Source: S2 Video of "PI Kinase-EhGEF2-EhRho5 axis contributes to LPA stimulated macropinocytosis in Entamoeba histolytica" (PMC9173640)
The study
The authors work on Entamoeba histolytica trophozoites, a parasitic amoeba of humans. They ask whether the small GTPase EhRho5 takes part in macropinocytosis (bulk fluid uptake), and how it behaves when cells are given LPA (lysophosphatidic acid), a lipid found in host blood.

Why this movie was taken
It is a FRAP (fluorescence recovery after photobleaching) experiment in live cells expressing GFP-EhRho5 from a tetracycline-inducible plasmid; grey level shows the GFP signal. Cells were serum starved. Left panel, labelled SS: serum starved, no LPA. Right panel, labelled LPA: serum starved, then 15 µM LPA for 15 min. A small spot of plasma membrane is bleached with the laser and then followed; a companion movie does the same on endomembranes. Confocal microscope, one image about every 1.6 s; the printed clock runs from 0 to 22 s. The bleached spot is not marked in the frames supplied, the exact moment of bleaching is not stated, and there is no scale bar.

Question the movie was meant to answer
After bleaching a patch of plasma membrane, does GFP-EhRho5 fluorescence return there, how quickly, and does this differ between cells without and with LPA?

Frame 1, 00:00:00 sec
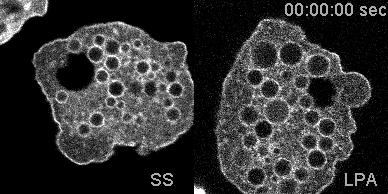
Each trophozoite carries GFP-EhRho5 in three connected pools: a thin plasma membrane rim, rings around many vacuoles, and a diffuse cytoplasmic pool. Rho GTPases generally hold membranes through a C-terminal lipid tail, switch between GDP- and GTP-bound forms, and when active recruit effectors that remodel actin. In other cells such switches help shape the ruffles and cups that close into macropinosomes; here EhRho5 may link LPA sensing to that machinery. Bleaching a membrane patch will test how mobile the protein is. Unbleached molecules could refill the patch by sliding along the membrane or by exchanging with the cytosol, whereas firmly held protein would leave a lasting gap.

At this moment both cells have EhRho5 on the surface and on vacuoles, so starvation alone does not clear it from the plasma membrane. Rings of differing strength suggest that vacuoles carry different amounts, and the largest dark compartment in each cell has little or no rim. Both cells extend rounded, vacuole-free lobes, probably pseudopods. The LPA cell is packed with vacuoles, many of them large, which would fit fluid uptake, but one cell per condition cannot establish this. No gap in either rim can be confidently called the bleached spot.

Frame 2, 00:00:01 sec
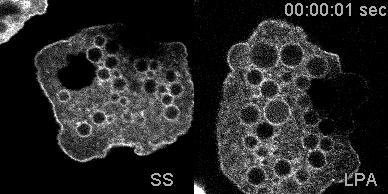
The laser has now destroyed GFP fluorescence at one margin of each cell, so the previous frame was the pre-bleach state. The protein and membrane there are probably still in place but invisible: the LPA cell's side lobe keeps a faint outline, which argues against retraction. That trace could be GFP that survived the bleach or molecules that have already returned.

In both cells the loss reaches beyond the plasma membrane into cytoplasm and nearby vacuole rims. The starved cell's darkening fades gradually inward, probably from the spread of the beam plus cytosolic GFP-EhRho5 diffusing during the bleach. Membrane recovery will therefore have to draw on unbleached rim or more distant cytosol.

Away from the bleach, the LPA cell pushes out a rounded lobe beside its large vacuoles within about 1.6 s. This is probably a pressure-driven bleb, common in this amoeba, and its rim already carries EhRho5. Neither cell shows clear refilling yet.

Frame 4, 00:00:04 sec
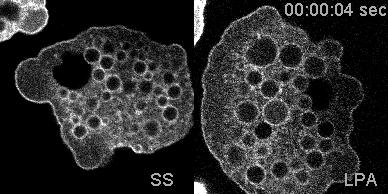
GFP-EhRho5 is returning to the bleached margins of both trophozoites within about 3 s, so at least part of the surface pool is mobile with or without LPA. By 4 s the rim is a dim, nearly continuous line at roughly 35% of its pre-bleach brightness in the starved cell and 40–50% in the LPA cell. The LPA cell's side lobe kept its position, confirming bleaching rather than retraction; the black area left at its base is mostly the large unringed compartment, not unrecovered cytoplasm.

The source of the returning protein stays open. The starved cell's rim brightens along the whole patch but lags in the middle, and the cytoplasm beneath has the same gradient, so cytosolic binding and sliding along the membrane would look alike. In the LPA cell the rim outpaces the cytoplasm just inside it, which would suit sliding, quick capture of scarce cytosolic protein, or some surviving GFP.

Meanwhile both cells bleb. The starved cell inflates a vacuole-free bleb by 3 s with a faint EhRho5 line across part of its base, at the former cell edge, gone by 4 s; this may be protein left on detached cortex. The LPA cell's earlier bleb merges into a broad advancing margin, and a new knob rises beside the bleached lobe. Blebbing therefore does not require added LPA.

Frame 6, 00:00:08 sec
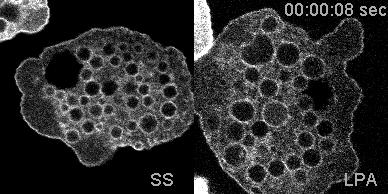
GFP-EhRho5 is still refilling both bleached margins: by 8 s each has a continuous rim with no obvious gap, but at only about half to 60% of its pre-bleach brightness. In the starved cell the rise is steady, and the cytoplasm under the patch, still clearly dimmer than before the bleach, fills alongside it. This fits a membrane pool resupplied over several seconds, not one that has already equilibrated. Changing cell shape and the noisier LPA image make any difference in rate uncertain.

Both trophozoites are also remodelling away from the bleach. The starved cell inflates a second vacuole-free bleb beside the first between 4 and 6 s, then slows as the older bleb shrinks, probably as cytoplasm is redistributed. The LPA cell lengthens a finger-like lobe and pushes a broad front against its neighbour; by 8 s granular cytoplasm and a vacuole occupy the upper part of that front. The new rims already carry EhRho5, either brought along with existing membrane or quickly bound from cytosol.

One large vacuole in the LPA cell becomes heart-shaped, possibly through fusion or squeezing by flow.

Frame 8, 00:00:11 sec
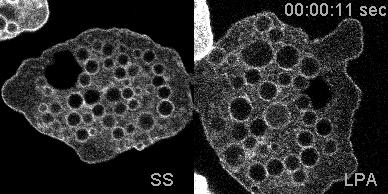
GFP-EhRho5 recovery now looks different in the two trophozoites. The starved cell's patch keeps filling, from about 60% of its pre-bleach rim brightness at 8 s to about 80% at 11 s, and the cytoplasm beneath also brightens slightly. The LPA cell's margin rises to about 60–70% by 9 s and then stays there. The LPA shortfall could be a less mobile fraction, or simply a larger share of the cell's GFP destroyed, since its bleached area is bigger relative to the cell; its noisy, moving side rim adds doubt. The bleach removed over a quarter of the starved cell's signal in view, so full recovery is not expected there either.

The starved cell turns its two neighbouring blebs into one tapered pseudopod. The notch between them is pushed outward by 9 s, then the tip stalls. Granular cytoplasm and small vacuoles fill the base of the former lower bleb, consistent with pressure-driven flow behind the advance. The rim stays EhRho5-positive throughout.

In the LPA cell, vacuoles likewise enter the broad front beside its neighbour, while the finger-like lobe holds its shape. The heart-shaped vacuole rounds up, as expected if membrane tension relaxes it after fusion or squeezing; the frames cannot separate these.

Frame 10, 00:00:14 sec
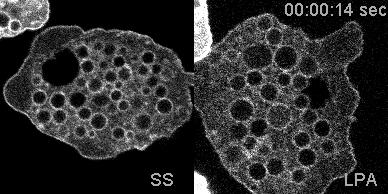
The starved trophozoite has thrown out another bleb, this time beside its largest dark compartment. That margin is still smooth at 12 s, yet by 14 s a broad, vacuole-free dome stands there, a speed that fits cytosolic pressure lifting membrane off its actin cortex better than slow actin-driven protrusion. As at the 3 s bleb, a faint GFP-EhRho5 line across part of its base follows the former cell edge. It may be EhRho5 left on the detached cortex: in Dictyostelium, blebs leave the old cortex behind as an actin scar (PMC5532237). Membrane above or below the focal plane could look similar. The dome's rim is already EhRho5-positive, so the protein arrived with the membrane or bound within about 1.6 s.

The older pseudopod's tip has stalled, perhaps as the new bleb relieves pressure, while vacuoles keep streaming toward its base.

The LPA cell changes less: its finger-like lobe narrows slightly at the tip. The starved cell's bleached rim gains a little more, reaching about 90% of its pre-bleach brightness and matching unbleached rim elsewhere, while the LPA cell's stays near 60–70%.

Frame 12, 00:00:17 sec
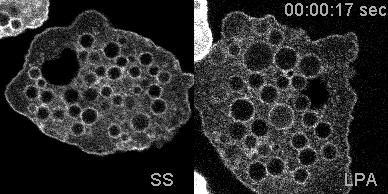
The starved trophozoite is blebbing serially along one margin: by 16 s a vacuole-free dome has risen beside the 14 s bleb, and it grows only slightly by 17 s, the fast-then-stalled course expected of pressure-driven expansion. The faint GFP-EhRho5 line across the older bleb's base breaks up by 16 s, and granular cytoplasm then starts to enter. This fits a detached cortex being dismantled, though a focal shift could also hide it. Vacuoles drift toward the new bleb's base, as if carried by cytoplasmic flow.

The LPA cell changes abruptly between 16 and 17 s. It throws out a rounded bleb on the upper margin and fills the notch beside its lower front, while its finger-like lobe shortens. Cytoplasm withdrawn from that lobe may feed the new protrusions.

The new rims carry EhRho5 in both cells. No clear lasting gap reopens at the bleached margins, so the plateau holds, although LPA-cell movement now blurs its side rim.

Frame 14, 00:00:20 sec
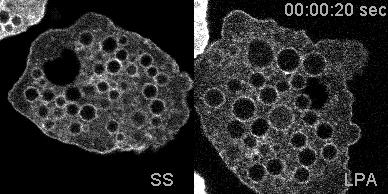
The LPA trophozoite keeps redistributing its cytoplasm through blebs. Its finger-like lobe, which shortened by 17 s, swells outward again with a rounded tip by 19 s and then stalls. A small, round bleb then appears farther along the same side between 19 and 20 s, while the side margin between the two draws in. This jump-and-stall course again fits shifting internal pressure more than steady actin-driven extension.

The new bleb already has an EhRho5 rim. The lobe's rim looks fainter at 20 s, perhaps because expansion dilutes the protein, or because the membrane tilts out of focus.

A full-sized, EhRho5-ringed vacuole appears near the neighbouring cell by 19 s, but with no cup seen closing it probably drifted into the focal plane and is not evidence of macropinocytosis.

The starved cell is calmer: its upper dome broadens and flattens, its pointed front draws back slightly, and a small knob opposite rounds up. No clear bleach gap reopens in either cell, so the plateau reading stands.

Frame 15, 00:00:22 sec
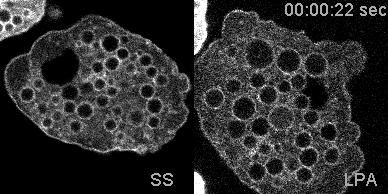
The starved trophozoite blebs again: in one interval the inward-curved margin between its pointed front and upper dome swells into a rounded lobe free of vacuoles. A faint GFP-EhRho5 line across its base continues the dome's rim along the former cell edge. This repeat of the 3 and 14 s pattern strengthens the reading of cortex-associated EhRho5 left behind as membrane lifts off, though membrane seen out of focus remains possible. Vacuoles stay behind the line, perhaps held back by that remnant. Concave margins also bleb preferentially in chemotaxing Dictyostelium (PMC5532237).

The LPA trophozoite also pushes out a broad lobe beside its small round bleb, which keeps its size. Both cells' new rims already carry EhRho5.

No clear bleach gap returns by the movie's end. GFP-EhRho5 thus refills plasma membrane over seconds in both conditions, by cytosolic exchange, sliding along the membrane, or both. The end levels differ in this pair: about 85% of the pre-bleach rim in the starved cell, like its unbleached rim, but 60–70% in the LPA cell. That would fit a less mobile fraction under LPA, yet one moving, noisy cell with a larger bleach cannot establish it.

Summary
EhRho5 is a Rho-family GTPase that occupies the plasma membrane, most vacuole rims and a diffuse cytoplasmic pool in both trophozoites. Rho proteins generally hold membranes through a lipid tail and, when active, recruit effectors that remodel actin.

At 0 s both cells were unbleached. By the next image, stamped 1 s, GFP-EhRho5 had been bleached at one margin of each, including underlying cytoplasm; over a quarter of the starved cell's signal was lost. A dim rim was back by 4 s and stood at about half to 60% of its pre-bleach brightness by 8 s in both. The starved cell's rim kept rising to about 85–90% by 14 s, while the LPA cell's levelled at about 60–70% from 9 s. The starved rim rose in step with the cytoplasm beneath it; the LPA rim at first ran ahead of its cytoplasm. Cytosolic binding and sliding along the membrane cannot be separated here.

Meanwhile both trophozoites repeatedly made vacuole-free blebs or lobes (starved: seen at about 3, 6, 14, 16 and 22 s; LPA: 1, 3, 4–6, 17, 20 and 22 s). Most rose within one image and then slowed or stalled, fitting pressure-driven protrusion. Vacuoles later flowed into some. New rims carried EhRho5 from first sight. No macropinocytic cup was seen closing.

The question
The movie answers partly. GFP-EhRho5 returns to the bleached plasma membrane in both conditions, with a dim rim by 4 s and no clear lasting gap by 22 s. A rough fit gives half-times of about 4 s in the starved cell and 2–3 s in the LPA cell, too close to separate in single cells.

The extent differs in this pair: the starved patch comes to match unbleached rim, whereas the LPA patch stays about a quarter below it. This would fit a less mobile EhRho5 fraction under LPA, but does not show it. There is one cell per condition, the bleached spot is unmarked, the LPA bleach covers a larger share of the cell in view, and its noisy side margin keeps moving. Bleach-corrected curves from many cells with matched spots are needed.

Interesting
1. Starved-cell blebs at 3, 14 and 22 s show a faint EhRho5 line across the base, along the former cell edge; the 3 s line is gone one image later. EhRho5 may stay on detached cortex, like the actin scar left by Dictyostelium blebs (PMC5532237). Confidence is moderate, since out-of-focus membrane could look similar. Test: image an actin marker, a membrane dye and GFP-EhRho5 together in fast z-stacks.

2. The largest dark compartment in each cell has little or no EhRho5 rim throughout and a lobed outline, while nearby vacuoles are ringed. In the companion dextran movie a similar compartment stays free of dextran while fluid-filled vesicles form nearby, so it is probably not a fresh macropinosome. It could be a store such as glycogen, which trophozoites keep as granules (PMC10739481), but that is a guess. Test: pulse-chase dextran with endosomal, lipid and glycogen stains.

3. The rim tracks the cytoplasm in the starved cell but leads it in the LPA cell, hinting that cytosolic supply and membrane sliding may contribute differently. In a reconstituted system, the chaperone RhoGDI keeps a soluble reserve and its release limits membrane binding (PMC12048676); E. histolytica has a RhoGDI gene (PMC13327543), untested here for EhRho5. Confidence is low. Test: compare FRAP of GTP-locked, GDP-locked and lipid-site mutants, and after RhoGDI knockdown; vary bleach-spot size to separate cytosolic exchange from lateral diffusion.

